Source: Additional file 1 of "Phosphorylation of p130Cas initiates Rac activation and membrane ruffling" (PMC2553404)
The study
The authors use cultured mouse embryonic fibroblasts to ask what follows when a single substrate of Src-family tyrosine kinases, the adaptor protein p130Cas, is phosphorylated. They force a modified kinase and a chosen substrate together with matching coiled-coil tags, and examine the actin cytoskeleton and cell edge in fixed and living cells.

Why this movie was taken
It is the reference condition for the live-imaging series. SYF cells, fibroblasts lacking the kinases Src, Yes and Fyn, were transfected with GFP-actin only (green, marks actin), with no added kinase or substrate. Other movies in the series show cells with Src restored or with other manipulations. Single panel, one colour, confocal microscope, 37°C, normal growth medium, 24 h after transfection. Five to six optical slices, each about 0.6 µm thick, of a single cell were combined at each time point; imaging lasted about 20 min. The movie has 50 frames; the exact frame interval is not stated, and the two frames seen carry no clock or scale bar.

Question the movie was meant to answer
How do the cell edge and the actin structures behave over time in fibroblasts without Src, Yes and Fyn?

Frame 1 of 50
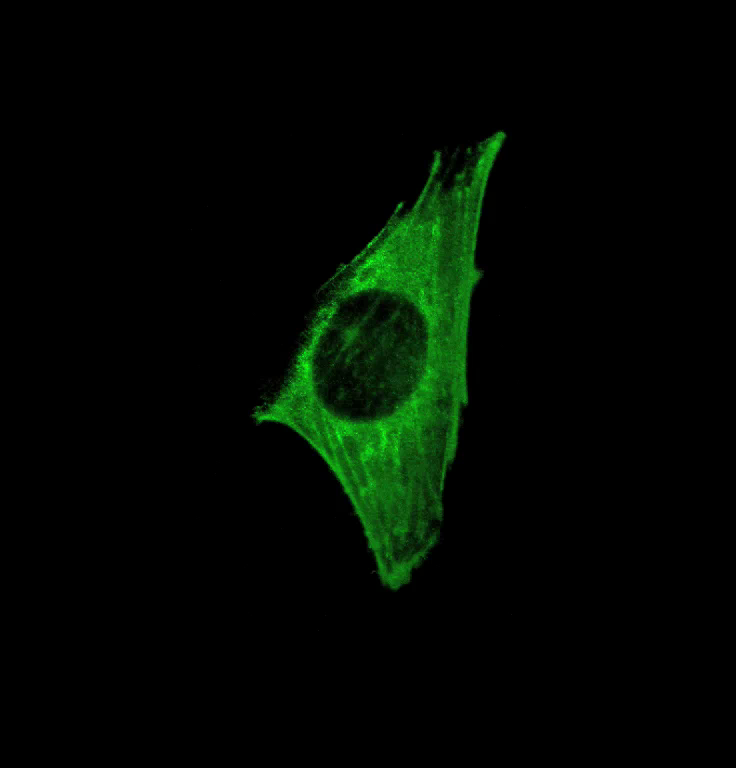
This fibroblast is held in shape by a balance between actin assembly, myosin II contraction and attachment to the substrate. In fibroblasts generally, Arp2/3-branched actin pushes out lamellipodia, while contractile stress fibres pull on integrin adhesions. Src-family kinases work at those adhesions: they phosphorylate p130Cas, which recruits Crk and DOCK180 to activate Rac, and they promote adhesion turnover. SYF cells lack Src, Yes and Fyn, so this cell shows what edge and actin behaviour remains without them, the baseline for the restored-kinase movies.

The cell is spread, polarised and apparently under tension. GFP-actin marks long, roughly parallel bundles along its axis, and thick cables line the smooth, inward-curving edges between pointed corners, as expected when contraction pulls the edge in between anchored sites. Short streaks at the forked end are probably bundle ends near adhesions, though no adhesion marker confirms this. No broad, actin-rich lamellipodium is evident; only small ragged fringes and projections interrupt the margin. The diffuse signal, strongest around the nucleus, probably combines unpolymerised actin with greater cell thickness. The nucleus largely excludes GFP-actin, and the faint fibres crossing it probably run above or below it, merged by the combined slices. Whether the edge is static or moving cannot be judged yet.

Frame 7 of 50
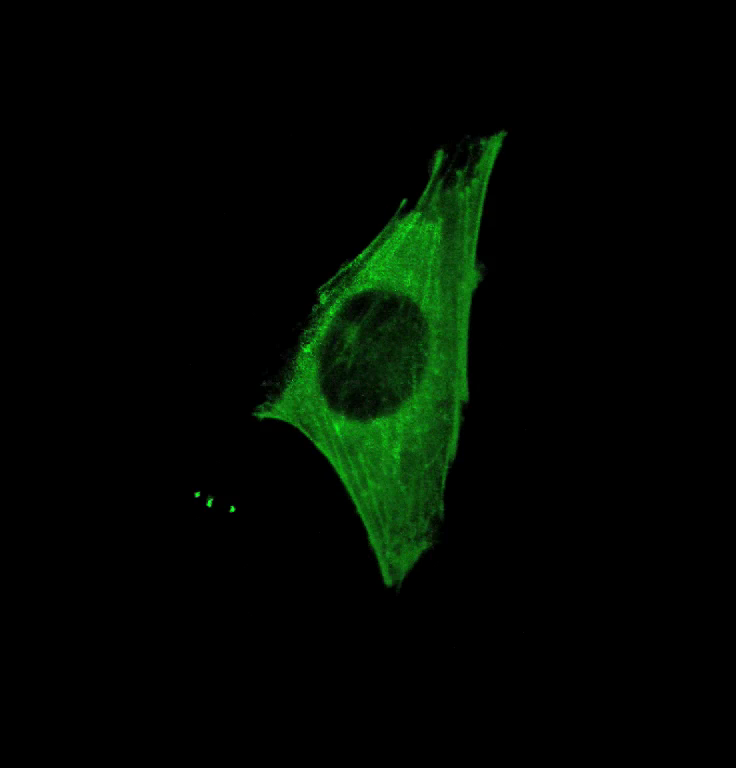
The cell holds its shape, so contraction and anchorage are staying nearly balanced. If the frames are evenly spaced, this interval is about 2.5 minutes, long enough for lamellipodia in motile fibroblasts to advance or ruffle visibly. Here the pointed corners keep their positions, the curved cables between them barely shift, and no broad sheet of GFP-actin emerges. That fits weak Rac-driven branching and slow adhesion turnover without Src, Yes and Fyn, but one cell cannot establish the cause.

The actin is not frozen. The blunt end opposite the fork gradually tapers as its small actin-rich cap thins, probably through local disassembly or slight retraction. Bundles along the edge beside the nucleus and at the base of the fork become more distinct, while patches around the nucleus fade. This could be bundle remodelling, but a small focus drift towards the cell's underside would look similar. Fibres crossing the nucleus persist, suggesting stable bundles.

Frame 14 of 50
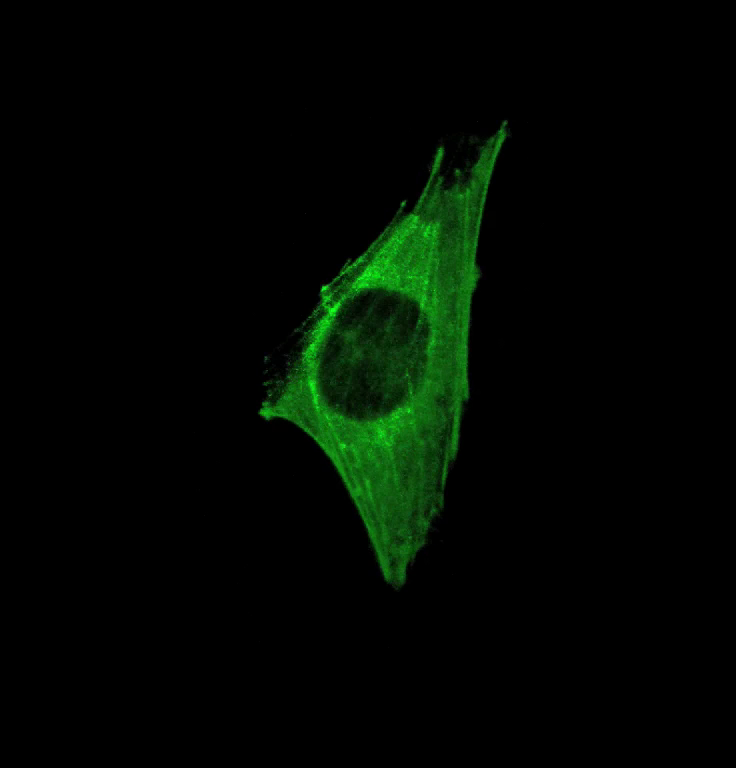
The cell is making small local adjustments within an anchored, tense outline, not migrating. The side corner gradually draws in slightly and becomes blunter and richer in GFP-actin, probably because contraction shortens its tip against a yielding attachment. The faint fibres and dots between this corner and the neighbouring spike now lie along a straighter line, which suggests a thin edge under tension, perhaps with retraction fibres. The end opposite the fork keeps narrowing on one flank, while one fork tip reaches slightly farther as a thin point. No sustained lamellipodium forms, as expected if Rac-driven branching is weak, though the cause is untested here.

A GFP-actin band strengthens along the nucleus on the side facing the corner, probably through bundle assembly or compaction. A bright patch below it appears and then disperses within a few frames, so actin is still reorganising locally. Fibres crossing the nucleus fade, so my earlier reading of them as stable was too strong; focus drift could contribute.

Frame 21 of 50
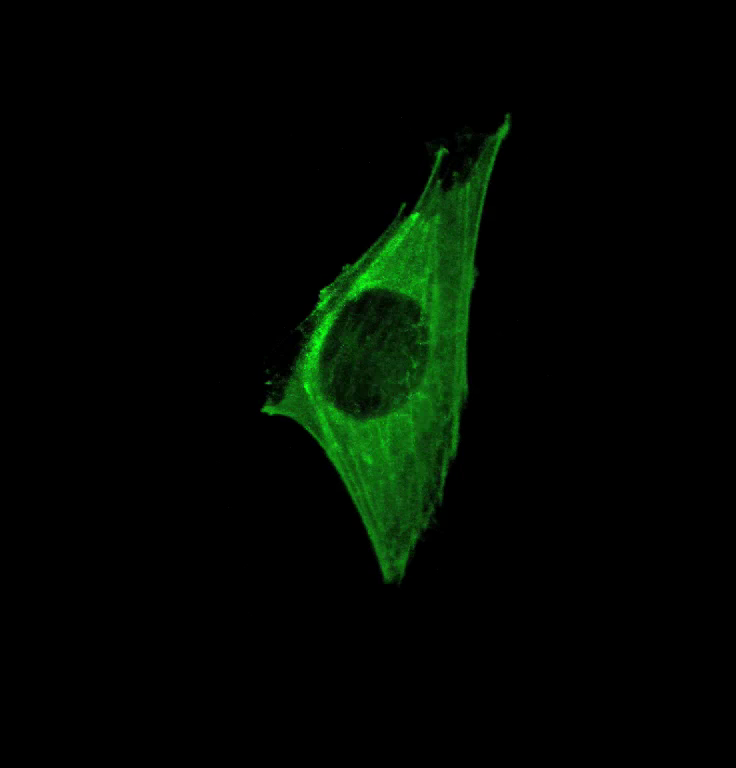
The cell keeps its anchored outline while it reorganises actin inside. The GFP-actin band along the corner-facing side of the nucleus strengthens and becomes more continuous, now running toward the fork, while the grainy perinuclear signal beyond it and at the opposite nuclear pole fades. A persistent, one-sided gain suggests bundles are being assembled or gathered there, probably by myosin II, although a focus shift could contribute to the fading. Along the far nuclear margin, short fine streaks change from frame to frame, so some actin near the nucleus turns over quickly or moves through the imaged slices.

At the edge, the longer fork tip reaches slightly farther and thickens behind its point, and the shorter one gains a small tuft late in the interval. A very faint GFP-actin veil spans the gap between them, so the fork is probably a thin sheet framed by two bundles rather than two free prongs. Between the side corner and the neighbouring spike, the outermost dots fade, but those close to the corner keep their place and one brightens, as a small remaining contact might. Protrusion therefore persists without Src, Yes and Fyn, but remains small and close to the fork.

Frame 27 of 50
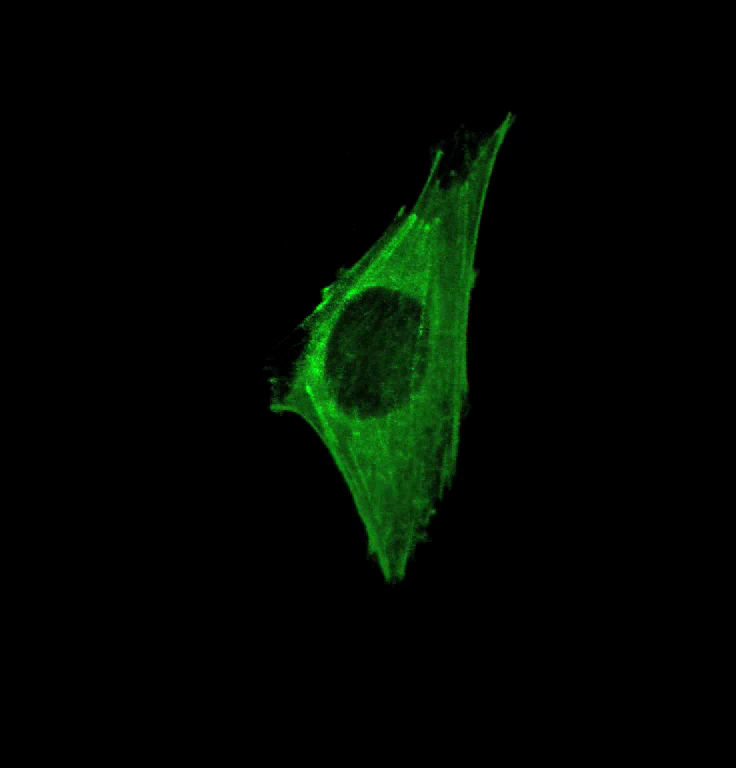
The cell's side corner is slowly giving way while most of its outline stays anchored. Its tip draws inward over several frames while the edge beside it stays smoothly curved, as expected if contraction is pulling on a slipping or weakening attachment. Faint GFP-actin dots just outside the corner suggest remnants still held to the substrate. The longer fork arm does the opposite: its narrow point holds its reach and diffuse GFP-actin fills in along its inner side, a slow, thin spread of edge rather than a ruffle. The shorter fork tip loses most of its tuft. Small tufts also appear along the flanks of the tapered end, one of them widening into a narrow strip on the flank facing the side corner.

Inside, the band beside the nucleus loosens into a broader, grainy zone, and the near nuclear margin shifts slightly away from the corner. This weakens my earlier reading of bundle assembly there; a thicker layer of loosely organised actin, or a focus change, is as likely. Bundle ends near the corner and fork base sharpen into bright points, perhaps at adhesions. Streaks at the far nuclear margin flare, line up along it, then mostly fade, again showing rapid local change.

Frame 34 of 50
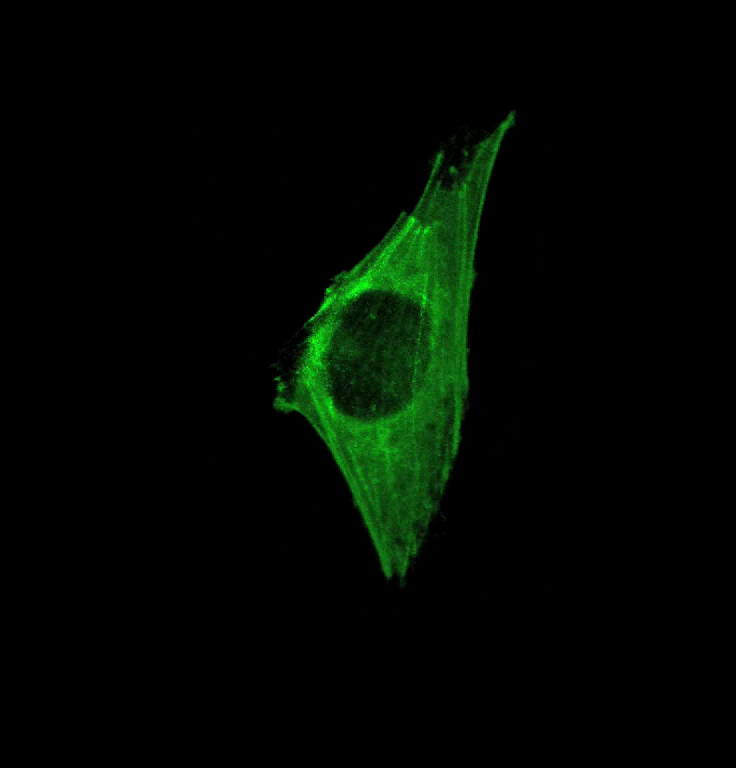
The cell keeps pulling in its weak points while it spreads thin edge elsewhere. The side corner draws in slightly further, and its narrow tip shortens into a blunt, actin-rich stub with dots beside it, consistent with slow retraction against a yielding attachment. A nearby bundle loses its bright inner end, perhaps as a contact there disassembles. At the tapered end, a faint veil of GFP-actin spreads beside the flank facing the corner, then another beside the opposite flank; each goes within a few frames, so membrane can spread here but is not retained. The longer fork arm does better: the thin sheet along its inner side widens and stays for the whole interval, while its tip ends thicker and blunter. The shorter fork tip briefly forms a small curl.

Around the nucleus, the grainy GFP-actin zone stays on the corner-facing side and blurs the nuclear margin, probably because actin or thicker cytoplasm overlaps the nucleus, or focus shifted. The beaded line along the far margin now keeps one straight course while its beads change in brightness, as a persistent thin fibre unevenly sampled by the optical slices would; the earlier hooked streaks here changed too much to be that fibre alone.

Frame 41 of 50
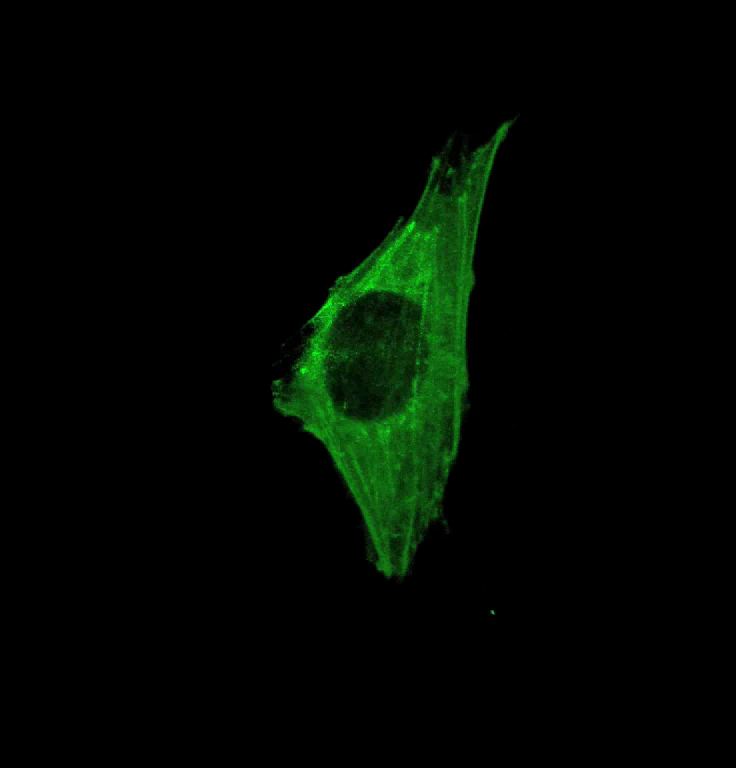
The cell begins to give up its fork end while adding edge at the side corner. The longer fork tip, which had been extending, draws back, the thin sheet along its arm narrows, and the shorter tip and the bundle ends at the fork base move the same way, toward the nucleus. The tapered tip stays put and the nucleus shifts less, so this is not the whole field drifting. Contraction pulling on slipping adhesions would explain it, though no adhesion marker shows this.

Meanwhile the side corner's tip stops drawing in, and the curved margin below it puts out a small bump, then a ragged ridge and fine spikes, and in the last frame a broader, actin-containing web. Filopodia-like spikes with membrane filling in between them would explain this, though a local relaxation of tension could also let the edge bow outward. Assembly at the edge still works without Src, Yes and Fyn, but stays local. Ragged tufts also return on one flank of the tapered end and a thin fringe forms near its tip, while no broad lamellipodium appears.

Inside, the grainy zone beside the nucleus thins and a compact GFP-actin spot persists at its corner-facing end. The fibre along the far nuclear margin holds its course, supporting a persistent bundle.

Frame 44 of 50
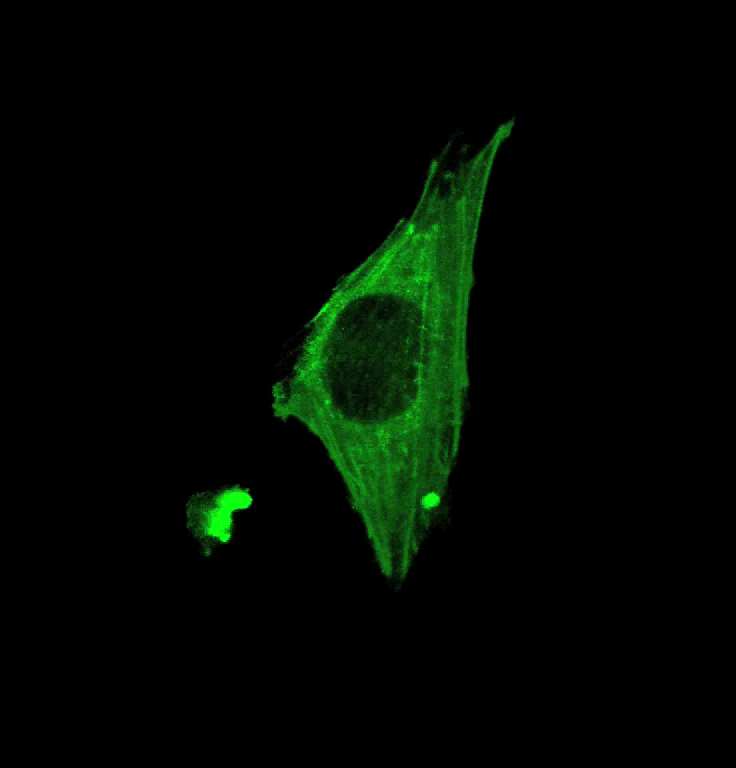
The cell is taking back most of the edge it had just added, so protrusion here still starts without lasting. At the side corner, the web below the tip narrows to a point, then gathers into a compact, two-lobed, actin-containing stub while the margin beneath returns to a smooth inward curve. Tension from contractile bundles probably pulls the new edge back before adhesions stabilise it. A small loop above the stub may be a ruffle or folded membrane. On the tapered end's flank facing the corner, short spikes appear and vanish within a frame or two, while a thin ragged fringe forms on the other flank. The longer fork tip loses its thin extension, becomes blunt, then sends out another fine point from a thicker end, and the bundle ends at the fork base slide a little farther toward the nucleus.

The compact GFP-actin spot beside the nucleus fades, which favours a transient cluster over a stable anchor. The far nuclear fibre persists, briefly brightening with short cross-streaks.

The intensely bright bodies arrive within two frames, one beside the cell and one over its flank; they are probably drifting cell debris, not actin assembled by this cell.

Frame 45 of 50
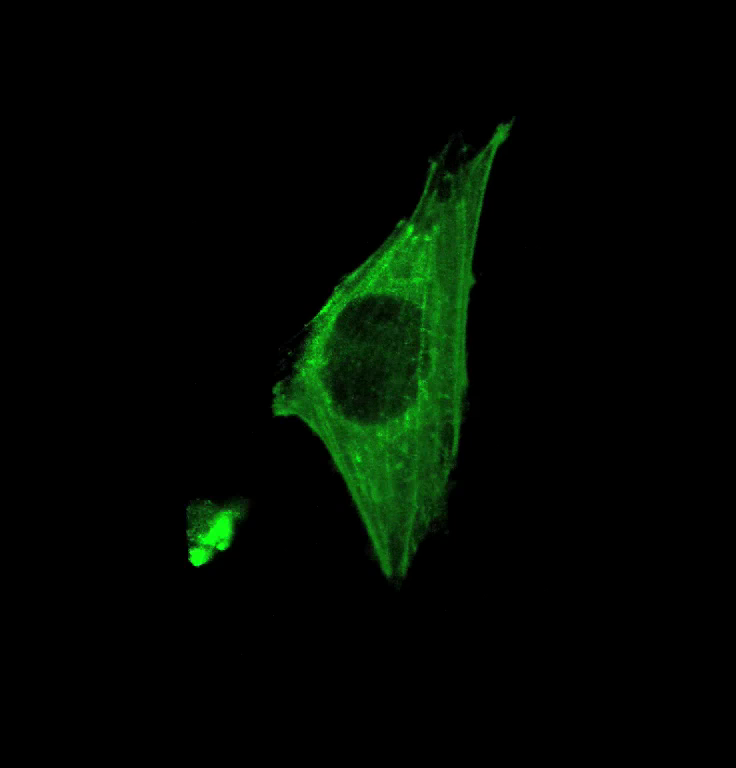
The cell's side corner is consolidating: over this single frame step, about 25 seconds if frames are even, its two-lobed stub fills into a squarer tab with a straight lower border that continues into the curved edge cable. Tension along that cable, drawn against a contact still holding at the corner, could smooth the border this way. The loop above it opens and dims, which fits a short-lived ruffle or fold better than a stable structure. The tab does not advance, so local actin remodelling here has not become a lamellipodium.

The faint ragged fringe on the tapered end's flank away from the corner is still there, changed in outline but not advancing, so it outlasts the spikes on the other flank. The longer fork tip keeps its fine point. The main cables, fork and far nuclear fibre hold. Scattered GFP-actin dots stand out below the nucleus, perhaps small clusters or a slight focus change.

The bright body over the flank is gone and the one outside has changed shape, supporting loose debris that leaves the cell's outline essentially unaffected.

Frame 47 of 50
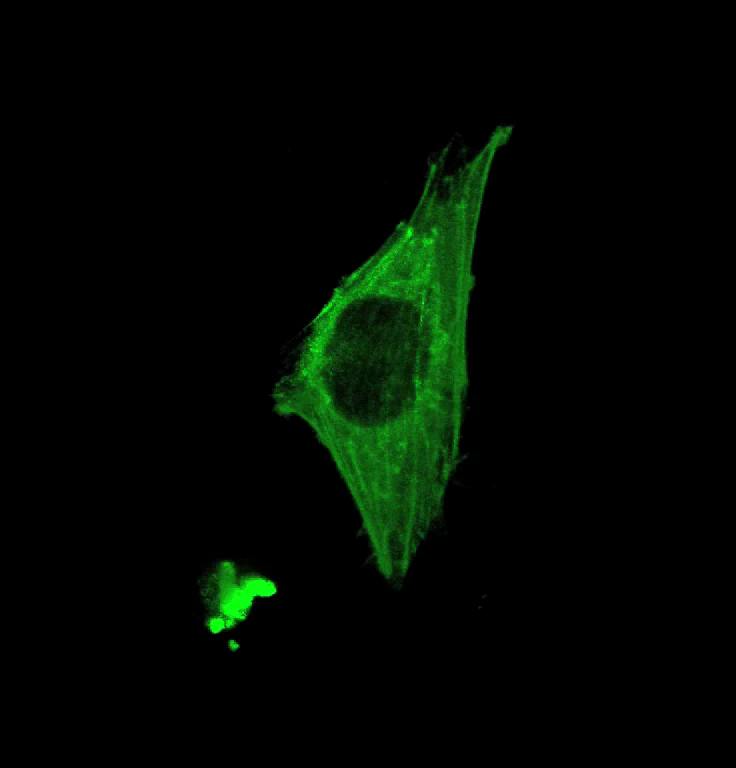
The cell's edge keeps probing with short, thin projections, while tension and anchorage hold most of the outline. Fine GFP-actin spikes appear on both flanks of the tapered end. Those on the flank away from the side corner arise in one frame and are longer in the next, about 25 seconds later if frames are even. Such growth suits filopodia better than retraction fibres, which are left behind by a withdrawing edge; the ragged fringe nearer the tip persists. No sheet fills in between the spikes.

The side corner's square tab holds for a frame, then its lower tip rounds and draws in slightly, so the consolidation I described was brief, probably because contraction still pulls on a weak attachment. A low bulge begins on the curved edge below it. The longer fork tip loses its thin extension and broadens, and the bundle ends at the fork base slip farther toward the nucleus, so the fork end is still being drawn in.

Below the nucleus, the dots fade, favouring transient clusters or a focus change. The far nuclear fibre persists, but nucleus shows on both sides of it, so it probably crosses above or below the nucleus just inside its margin rather than along it.

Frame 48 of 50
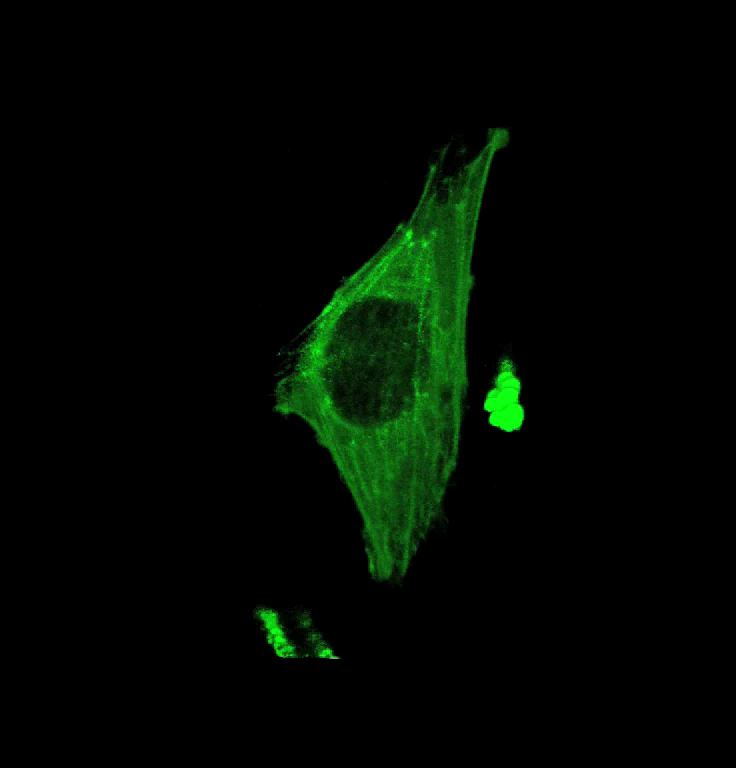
The cell turns over its fine projections within a single frame step, about 25 seconds if frames are even, while its main anchors hold. At the tapered end, the spikes on the flank away from the side corner are almost gone. On the opposite flank, a narrow strip with an actin-rich rim replaces the spikes and broadens the tip. The spikes may have folded back or been joined by a little membrane, making a small ruffle. Such rapid loss favours short-lived protrusions over anchored retraction fibres, but they could also have left the imaged slices.

The broadening end of the longer fork tip swells into a knob without reaching farther, perhaps as a local ruffle or as slack membrane gathered while this end is drawn in. The side corner's tab shows a thinner interior inside a faint rim, and fine fibres and dots above it stand out, consistent with retraction fibres. The low bulge on the curved edge below it becomes more distinct.

Inside the cell, bundles and grainy actin hardly change, so this turnover is confined to the edge. The bright bodies change position again, as loose debris would.

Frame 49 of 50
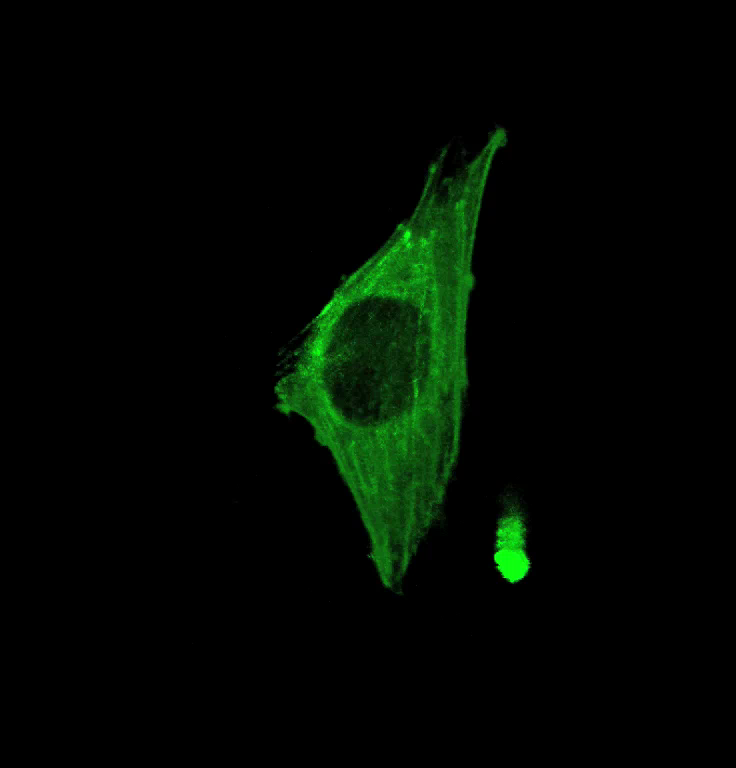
The cell withdraws the narrow strip it had just made at the tapered end, so this protrusion also lasted only about one frame step. The flank facing the side corner is nearly straight again, leaving a small nub, and the tip is narrower and reaches slightly farther with a faint fringe. Membrane folding back along the tense edge bundle would explain this, as would the strip leaving the imaged slices. The opposite flank stays ragged but does not advance.

At the side corner, the thin-walled tab fills in and becomes a lobed, GFP-actin-rich stub, while the bulge on the curved edge below it fills out. Actin is probably gathering in folded or ruffling membrane, without a spreading lamellipodium. The knob on the longer fork tip shrinks without the tip reaching out again, so that swelling was brief too.

The long bundles and the far nuclear fibre persist, so the contractile framework stays in place while the edge around it changes within tens of seconds.

